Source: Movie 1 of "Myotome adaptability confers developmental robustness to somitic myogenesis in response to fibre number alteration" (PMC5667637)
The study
The authors count, stain and film Pax7-expressing muscle precursor cells in zebrafish embryos and larvae, in wild type and in myod mutants, to learn how precursor behaviour and muscle size are controlled.

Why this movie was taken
It is part of the live description of precursor cells in larvae not described as myod mutant. Green is GFP from the pax7a:EGFP reporter, which marks Pax7a-expressing cells; the text says these fish were bred on a pfeffer background to remove pigment cells (xanthophores) that would also express Pax7. Confocal time lapse, presumably lateral view with dorsal up and anterior left, as for the paper's other images. One field is shown at three depths, one after another: superficial, +6 µm and +13 µm (label lower left). The clock (upper left) restarts at t=0 for each depth, so a jump there is not a biological event. The full period is about 5.5 h. White arrows were added by the authors. The followed cell starts at the vertical myoseptum (somite boundary) near the dorsal edge of the myotome. Exact age, frame interval and scale are not stated.

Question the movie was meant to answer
What do the marked cell's position and shape do over time, at each depth?

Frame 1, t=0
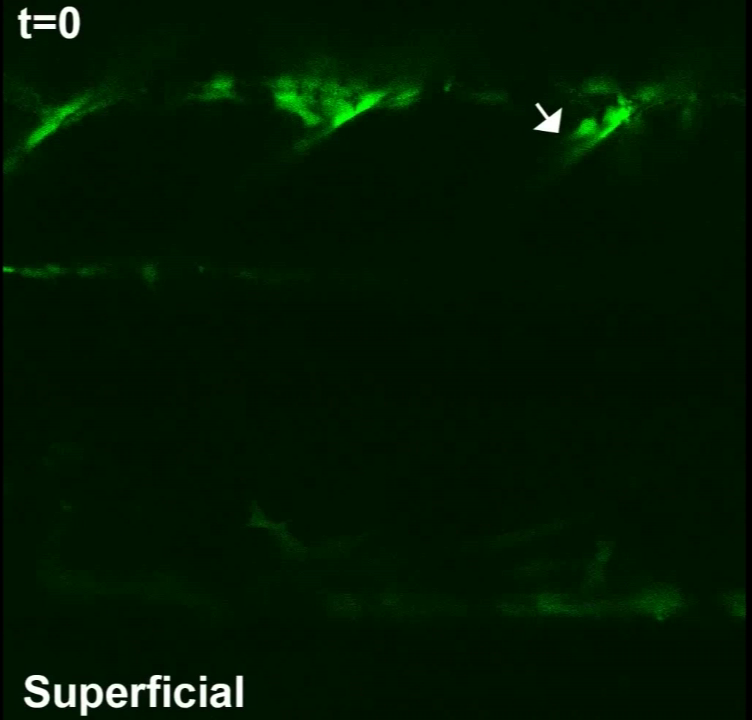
The system is the reserve of muscle precursors in a larval somite. Each myotome is a block of contractile fibres that run from one vertical myoseptum, the collagen-rich somite boundary, to the next. Fibres cannot divide, so growth depends on mononucleate Pax7-expressing cells. From other work, these derive largely from the dermomyotome-like layer on the somite surface; they can divide, enter the myotome, switch on myogenic factors such as Myod and Myogenin, and then fuse with fibres or build new ones. GFP reports pax7a promoter activity but is stable, so a cell may stay labelled after pax7a declines. Filming three depths tests whether a precursor stays at the boundary or leaves it, and whether it moves inward among the fibres.

At the start, precursors in the superficial plane are concentrated at the dorsal edge of the myotome, where brightly labelled cells lie stretched along the oblique myosepta, while the broad fibre territory between boundaries is almost empty of GFP. The arrowed cell has a compact, rounded body against the anterior side of one such boundary, beside elongated neighbours, with no clear process reaching into the myotome. Fainter cells line the ventral edge, and a thin labelled row probably marks the horizontal myoseptum. One frame cannot show whether the marked cell is resting, about to divide or starting to migrate.

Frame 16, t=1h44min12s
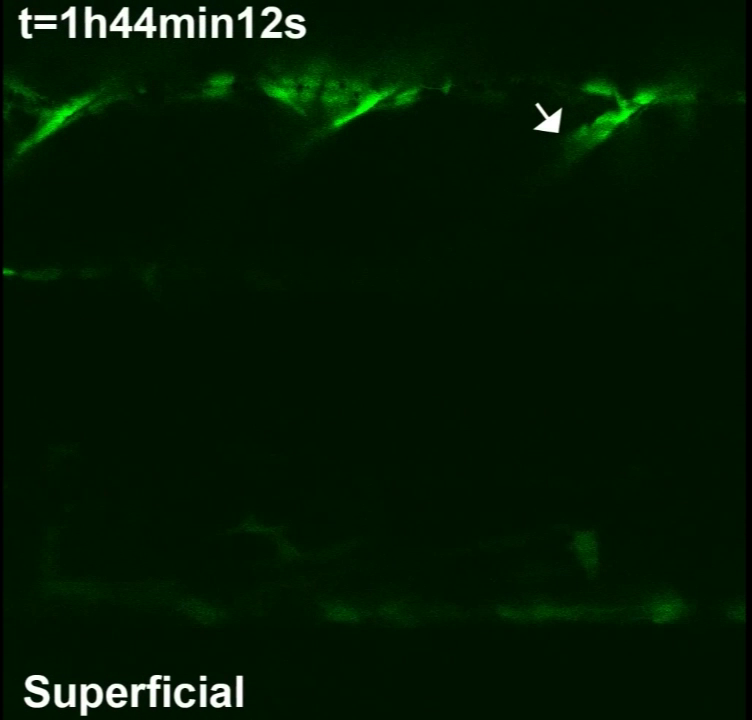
The marked precursor gives up its compact, rounded shape but has not crossed into the fibre territory in this plane. It still bulges from the boundary at about 20 min, turns angular by 40 min, then becomes lower and dimmer, its outline merging with neighbours along the myoseptum. Actin remodelling and new adhesion to the boundary matrix could flatten it this way. It could equally be sliding inward, leaving only its outer part in this optical section; slight focus drift may add to that, since the horizontal row also fades. The deeper planes should separate these options. I see no clear division.

The elongated precursors on neighbouring myosepta stay in place, so the boundary population is not moving as a group. Motility is not confined to the marked cell, though: near the ventral edge, a thin, branched labelled cell shortens into a broader wedge, and a fine process appears between labelled cells along the dorsal edge.

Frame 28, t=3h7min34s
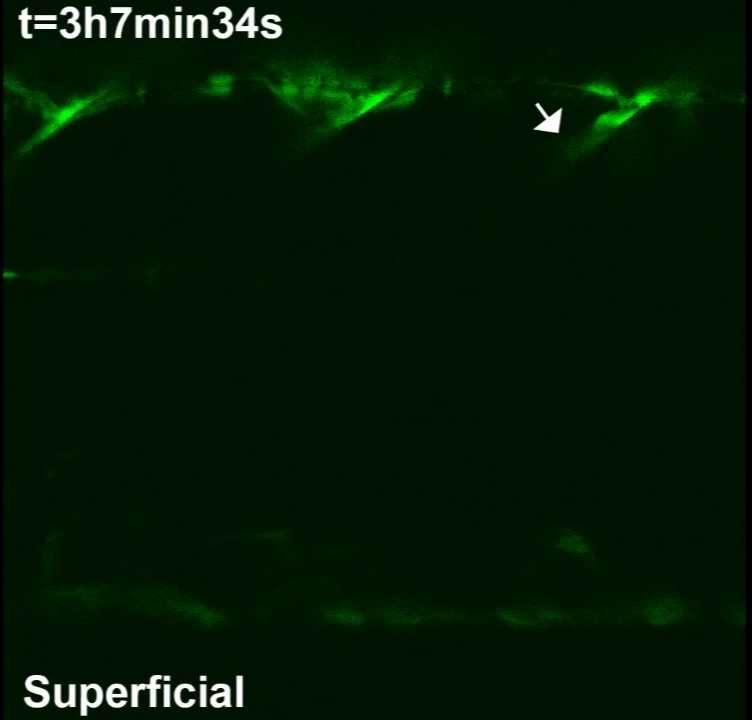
The marked precursor continues to withdraw from the superficial plane without stepping sideways into the fibre territory. The label beside the arrow loses more than half its remaining strength, mostly between about 1h44 and 2h26, until only a faint streak along the myoseptum remains, while the neighbouring cell just dorsal to it stays bright. Bleaching cannot explain so local a loss. Outward focus drift could explain much of it, because the horizontal row also fades by about a third over this interval, and a cell at the deep limit of the section would vanish first. The cell has probably flattened against the boundary matrix, or lies or moved deeper along it. Rapid loss of reporter is less likely, because GFP is stable. I still see no division.

Other precursors appear to remodel while staying near the borders. A cell at the dorsal tip of the same boundary shows a thin process running anteriorly along the myotome edge by about 2h05, clearer by 3 h, which may be actin-driven exploration; the whole cell has also brightened, so an outward-sliding section may be revealing more of it. At the next boundary anteriorly, label fills part of the gap between dorsal cells and the myoseptum, consistent with cell spreading. Ventrally, the wedge-shaped cell tilts and rounds up, its body shifting only slightly.

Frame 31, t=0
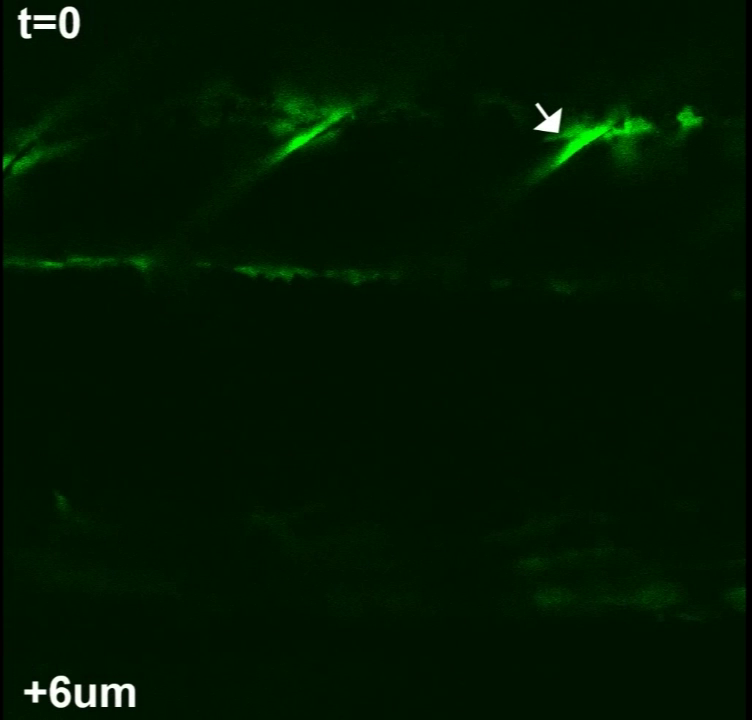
The clock has restarted, so this is the precursor pool at the beginning of filming seen 6 µm deeper, and nothing has moved since the last frame. At this depth too, precursors hug the boundaries. The fibre territory between the dorsal myosepta is almost free of label, so few or no Pax7a-reporter cells lie among these fibres at the outset.

Beside the arrow, a strongly labelled cell lies stretched along the myoseptum, tapering ventrally, with a short point projecting anteriorly toward the fibres. It is probably the deeper part of the marked precursor, whose rounded outer part sat in the superficial plane, though an underlying neighbour could look the same. If it is one cell, it already reached inward at the start, making later inward sliding plausible.

The horizontal row is much stronger here, supporting its identity as horizontal myoseptum. Its earlier fading would therefore fit slight outward focus drift, which could also have exaggerated the marked cell's withdrawal.

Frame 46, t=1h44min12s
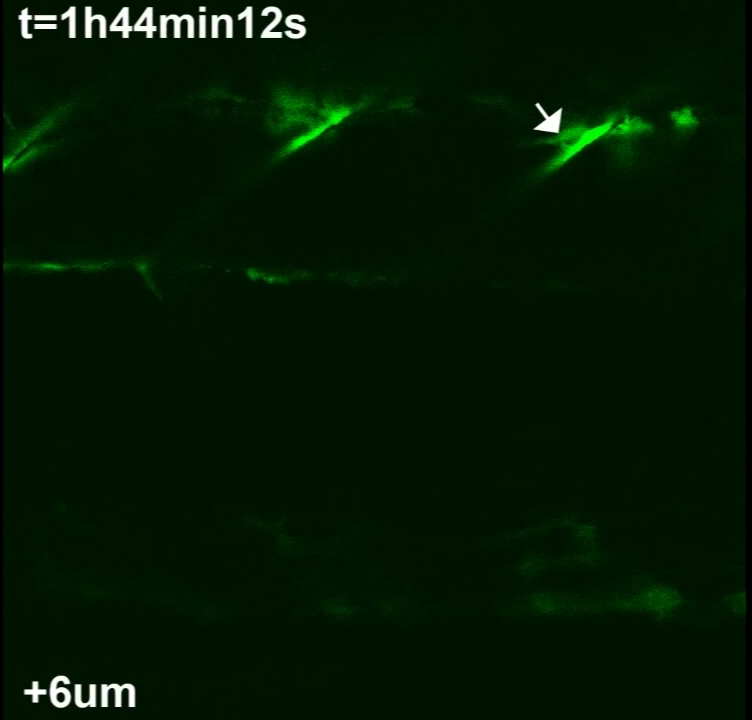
The marked precursor is sending a process away from the somite boundary at this depth, while its body stays stretched along the myoseptum. The short anterior point seen at the start is already longer by about 20 min and keeps lengthening into a thin process that reaches roughly a fifth of the way to the next boundary by 1h44, when a dark cleft separates its base from the body. Such growth probably reflects actin-driven protrusion with new adhesions forming ahead of the body, either to explore or to prepare to leave. In other pax7a:EGFP larvae, cells at vertical myosepta extend processes toward the middle of the myotome before migrating there [PMC4548158]. An overlapping neighbour could own the process, since the two are not cleanly resolved. The body does not enlarge as the superficial part dims, so inward sliding is not supported.

Another precursor, where the horizontal and vertical myosepta meet, extends a thin ventral process from about 20 min to 1 h, apparently along the boundary's ventral arm. A faint version lengthens over the same hour in the superficial plane, which favours real growth. The rest of the horizontal row fades in places, consistent with outward focus drift, but neither the superficial start nor this depth held a long process that drift could have brought into view. I see no division.

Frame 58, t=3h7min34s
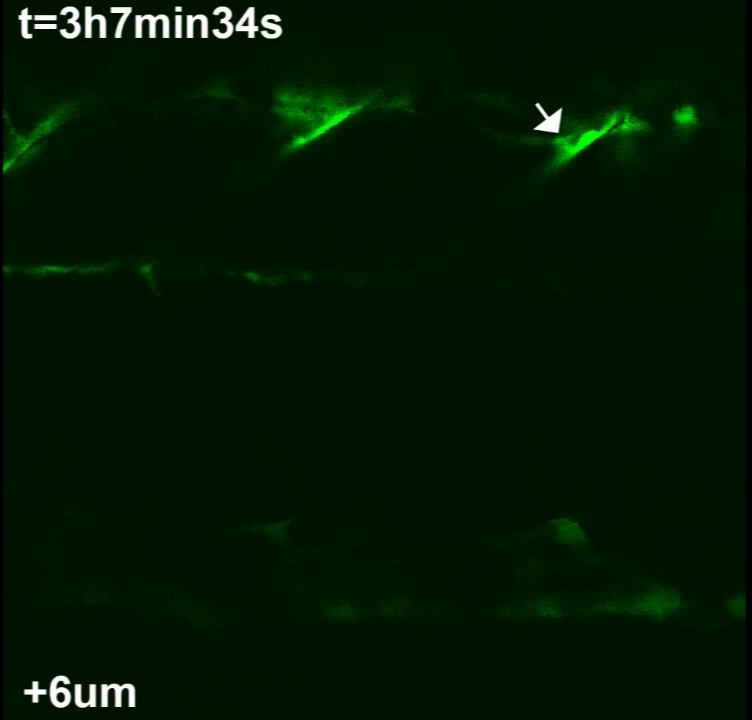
The marked precursor's process now reaches farther into the dorsal myotome, while labelled body remains on the somite boundary. The process lengthens steadily through the interval, and by 3h07 it runs anteriorly as a faint, fine strand about a third of the way to the next boundary, its tip bending dorsally, roughly along the expected fibre direction. The broad sheet of label at its base recedes, leaving a notch between the process and a rounded bulge on the body. The cell may be narrowing a broad protrusion into a slender one that probes between fibres, with the bulge perhaps housing the nucleus. Drift complicates this: the rest of the field now resembles the starting superficial plane about as well as its own start, so the section has slid outward by roughly half of the 6 µm step. That could thin the process by cutting its outer face, but no process existed in the shallower plane, so the lengthening is real. I see no division, though an overlapping neighbour could still contribute.

Ventrally, a diffuse, looped precursor comes to look like a compact wedge trailing a thin anterior process. The superficial plane already showed this cell as a wedge at 1h44, so the change here is mostly the section reaching its outer face. The process at the horizontal myoseptum stops lengthening, and elongated precursors on the other boundaries hold their positions.

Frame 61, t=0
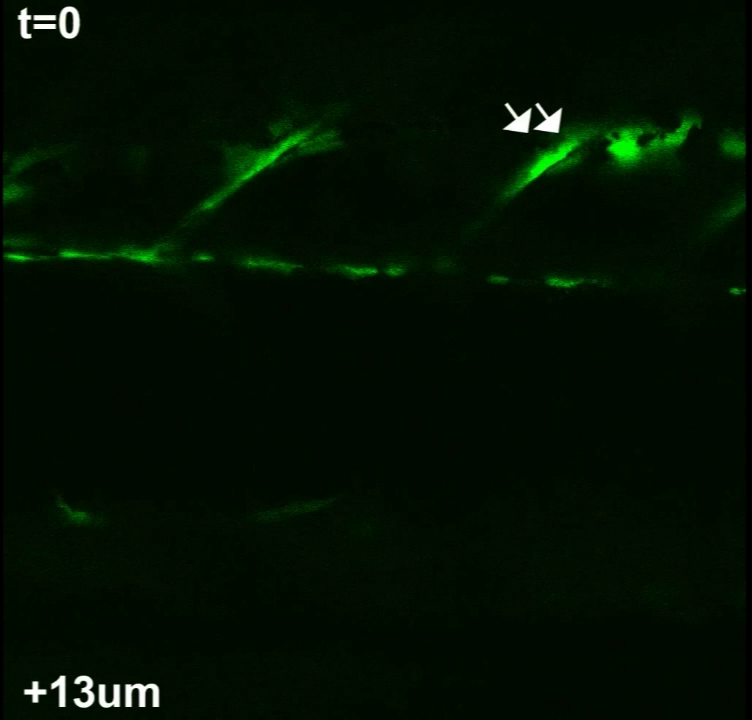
The clock has restarted, so this is the precursor pool at the start of filming, now 13 µm below the first plane. Deep in the myotome, precursors still occupy connective-tissue boundaries rather than the spaces between fibres. GFP follows the dorsal myosepta farther toward the horizontal myoseptum, where short separate segments are probably individual elongated precursors. The broad ventral-edge population is almost gone, which fits those cells lying mainly on the myotome surface.

Beneath the two arrows, label forms a tapering strip along the myoseptum, with no resolved process entering the fibre territory. The marked precursor may extend this deep, or the strip may belong to neighbours pressed against the same matrix. The paired arrows could mark two cells or two positions of one cell, and this frame does not say which. The smooth anterior side gives a clean baseline. A process appearing here later could have grown at this depth, or the outward drift seen in the shallower series could carry the section up to the process at +6 µm; only features absent from that plane's start would show new growth.

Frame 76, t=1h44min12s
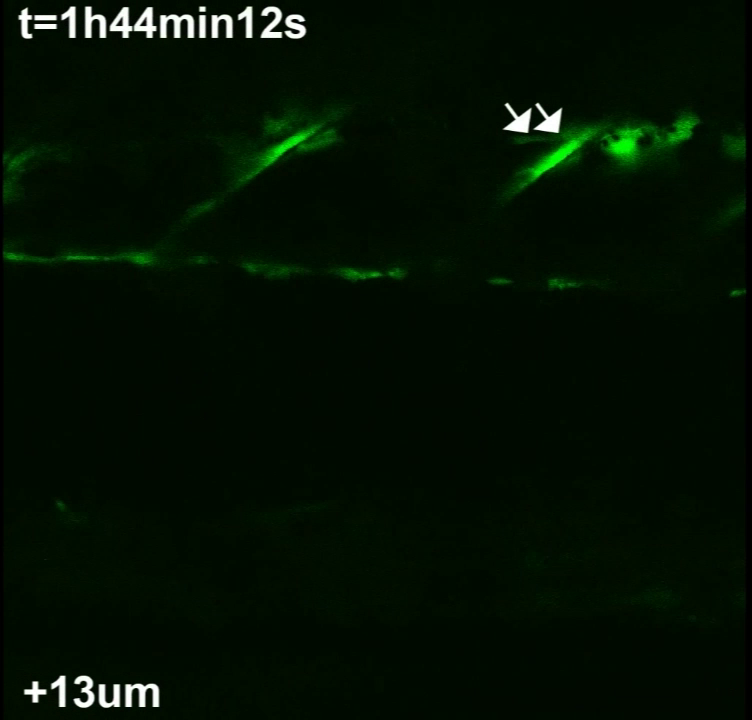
The marked precursor now appears to have a process among the deep dorsal fibres, while labelled strip remains on the somite boundary. The anterior side of the strip was smooth at the start. A faint strand shows beneath the arrows by about 1 h, and by 1h44 it is a thin process running anteriorly, roughly along the expected fibre direction. At the same clock time its tip lies at nearly the same distance from the boundary as the tip at +6 µm, so both depths probably sample one actin-driven protrusion. Its later appearance here does not show that it grew inward: the rest of this plane has moved part of the way toward the starting +6 µm view, so outward drift could have brought the process into the section. Its forward growth is better supported, because both depths show the tip advancing together. Nothing thicker has followed it, so this is probing, not yet migration.

On the next boundary anteriorly, a small ventral mass separates from the main strip at about 20 min, then stretches into a slender segment along the myoseptum by 1 h. This is probably a precursor elongating against the matrix; I cannot establish a division. Other boundary precursors largely hold their positions.

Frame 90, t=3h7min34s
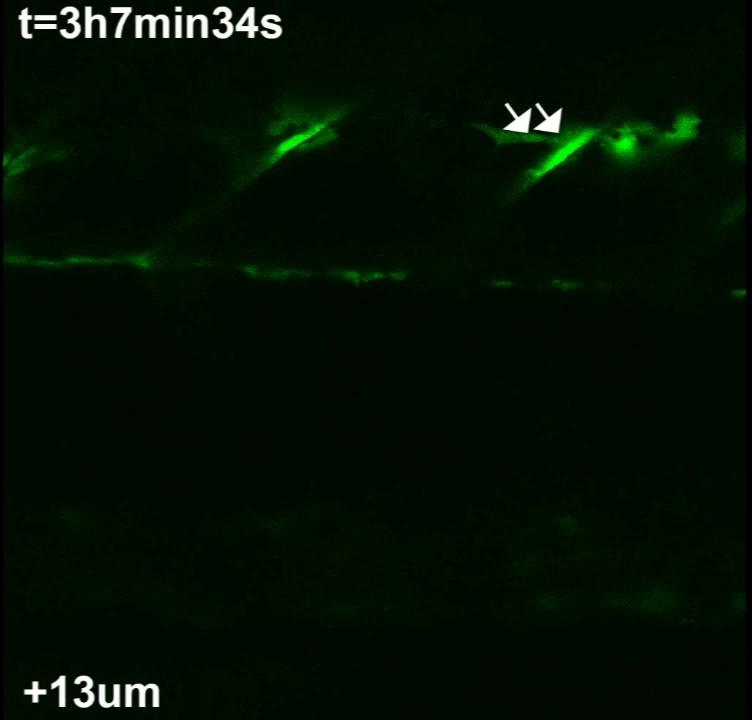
The marked precursor is putting more of itself among the deep dorsal fibres: its thin process has become a broader arm with a forked tip, though strongly labelled strip still lies along the myoseptum. The front is blunt at about 2h05, and by 2h26 it has split into a tapering dorsal-anterior point and a short ventral spur, both of which lengthen a little more by 3h07, when the arm reaches about a third of the way to the next boundary. Branching like this probably reflects competing actin-rich protrusions testing routes between fibres, while the thickening suggests that cytoplasm is entering behind them.

The section keeps sliding outward: away from the marked cell, this plane now looks more like the starting +6 µm view than like its own start. That alone could make the arm look thicker here while the +6 µm process thins, so the pair does not show material moving inward. The long forked arm is not simply a shallower feature brought into view, because the +6 µm plane held only a short point at the start. Whether the nucleus has moved is unclear, and the arm could belong to a second cell overlapping the strip. I see no division or detachment, and most boundary precursors stay put.

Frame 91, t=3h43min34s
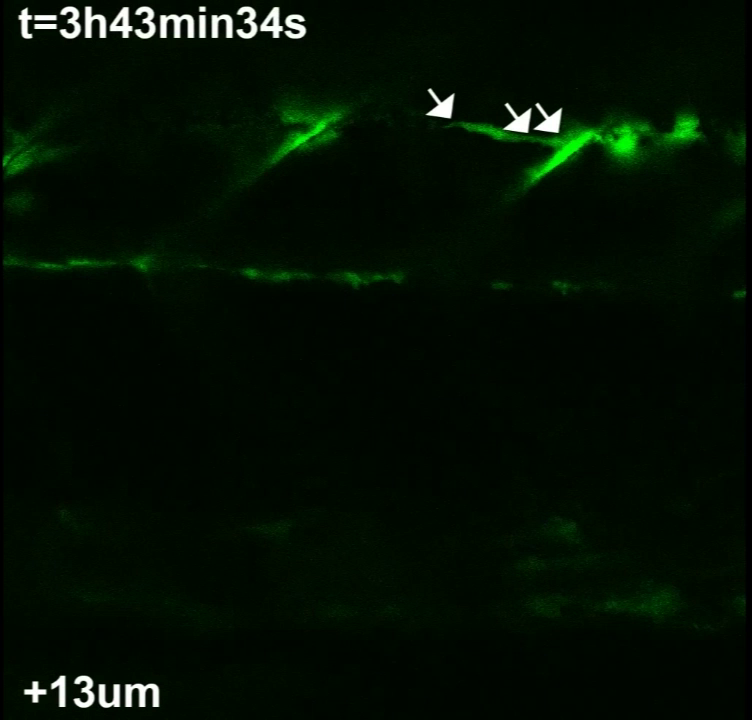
The marked precursor now has a single leading process in place of its forked front, reaching farther anteriorly, to a little under halfway to the next boundary. The ventral spur is gone, while the dorsal-anterior branch has lengthened to a fine tip, where the authors have added an arrow. One branch has probably gained stable adhesions and been reinforced by actin while the other retracted, a common way for migrating cells to choose a route, but the switch fell within a 36-minute gap and was not itself seen.

The arm's front segment is now clearly brighter than the thin neck joining it to the myoseptum, suggesting that more cytoplasm, perhaps even the nucleus, is moving forward. The label on the boundary remains strong, however, so either the cell body is still there or a neighbour stays behind as the marked cell leaves. Labelled structures generally look about a third brighter than before, so only the contrast within the arm is informative. Ventral-edge label roughly doubles, and the rest of the plane now closely matches the starting +6 µm view, so the section has moved outward again, several micrometres in all, and could miss a deeper spur. That would not readily explain the directed elongation. I see no detachment or division, and other boundary precursors largely hold their positions.

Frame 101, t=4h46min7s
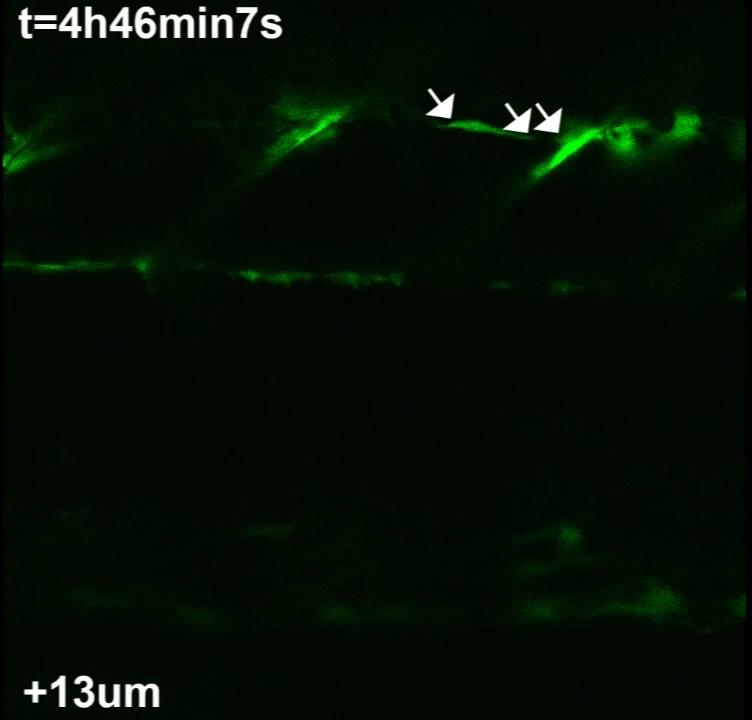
The marked precursor appears to let go of the somite boundary and now lies among the deep dorsal fibres as a separate spindle. The neck to the myoseptum is almost broken by 4h05. A clear gap is present by 4h26, and the small stub left on the boundary then recedes. The front tip hardly advances, so this phase is mainly rear release: adhesions to the boundary matrix probably disassemble and actomyosin contraction draws the tail forward. By 4h46 the cell has a thicker middle, which could hold the nucleus, between two tapered ends, and lies roughly along the expected fibre direction.

The myoseptum strip stays bright, so it probably belongs at least partly to a neighbour, and my earlier reading of it as the marked cell's body now looks doubtful. A connection outside this plane, or a division hidden there, remains possible. Other boundary precursors largely stay put, so detachment is an individual event. Nothing here shows differentiation or fusion.

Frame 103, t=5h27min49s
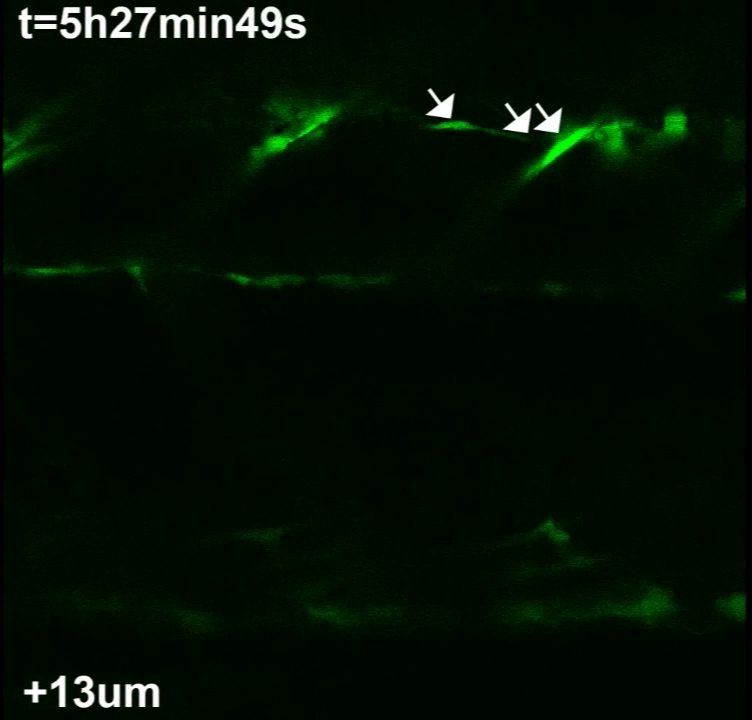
The marked precursor stays free of the somite boundary and settles into a slender, bipolar spindle among the dorsal fibres, with little further migration. Its thickest part, which could hold the nucleus, lies slightly farther anteriorly, and a longer, finer tail trails toward the gap at the myoseptum. Boundaries and neighbours shift anteriorly too, so about half of its apparent advance is tissue or stage drift, leaving a forward step of only a few per cent of the myotome's length. Contractility may still be drawing cytoplasm forward while weak rear adhesions hold the tail, though a further outward shift of focus could also thin it.

The bright neighbour stays stretched along the myoseptum. On the next boundary anteriorly, labelled precursors look more lobed, with dark gaps between them, and ventrally an angular precursor shows a clearer anterior process. Both may be real remodelling, but the field away from the marked cell now matches the late +6 µm view best, so the section may simply have reached their outer parts. None visibly leaves its boundary.

Across the depths, the sequence fits protrusion, forward movement and detachment along the fibre direction; movement inward is not shown, because the section drifted outward. I see no division or fusion, and persisting GFP cannot show whether the cell has begun differentiating.

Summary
Muscle fibres cannot divide, so a somite grows by recruiting Pax7-expressing precursors, most of which here stay against the somite boundaries. At the start, apart from faint label along the dorsal edge, the fibre territory anterior to the marked boundary holds no obvious labelled cell at any of the three depths.

The marked precursor begins compact beside the myoseptum and fades from the superficial plane by about 2h26. At +6 µm a short point is already present and lengthens from the first 20 min. At +13 µm a process is visible by about 1 h, forks by 2h26, and is a single leading arm by 3h43, a little under halfway to the next boundary. The rear connection breaks between 4h05 and 4h26, leaving a spindle that persists to 5h28, probably through front protrusion followed by rear adhesion release.

Inward migration is not established. Every series drifts steadily outward: at +13 µm the rest of the field looks more like the starting +6 µm plane than its own start by 3h07, and matches it best at 3h43 to 4h05, after a 36-minute gap in which ventral-edge label doubles. The section therefore moved outward by several micrometres, which can explain the superficial fading and the late appearance of the process at +13 µm.

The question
The movie answers partly. A cell at the vertical myoseptum changes from a bulge or strip with a short point to branched to bipolar, and moves anteriorly into the dorsal myotome, roughly along the expected fibre direction. The +13 µm frames from 1h44 to 5h28 show this best: process, fork, single arm, then a separate spindle by 4h26. The forward growth is real, since the tip advances in step at +6 and +13 µm and no starting plane contained a long process. Departure is well supported, because the break occurs while ventral label and the field pattern change little, and the bright neighbour stays put.

Three points remain uncertain: whether the superficial rounded cell is the same cell, because labelled cells overlap; whether it changes depth at all, because of drift; and whether an undetected division preceded departure. Differentiation and fusion cannot be judged.

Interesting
1. The leading process forks by 2h26 and keeps only its dorsal-anterior branch by 3h43. The precursor may be choosing a route between fibres. I am fairly sure of the fork, less of how the spur was lost, because that fell in the 36-minute gap and the focus shifted. Label actin and fibre membranes together, then disturb Rac or integrin function.

2. One precursor leaves while its bright neighbour stays on the same myoseptum. Departure may depend on individual state, such as early myogenic commitment, rather than a shared signal. In other pax7a:EGFP larvae at 3 days, cells also extend processes and then move from vertical myosepta, while most stay [PMC4548158]. The contrast here is clear, but comes from one example. Mosaic or photoconverted cells with a myogenin reporter, followed over days, would test it.

3. Separate labelled segments line the horizontal myoseptum, and one cell where it meets a vertical boundary extends a ventral process in the first hour at +6 µm and, faintly, in the superficial plane; it is visible again at +13 µm by 5h28. They may be a further precursor reserve, or another pax7a-expressing lineage. Their position is clear; their identity is uncertain, and the late view at +13 µm probably reflects drift. Pax7 staining, pigment and glial markers, and lineage tracing would distinguish these.

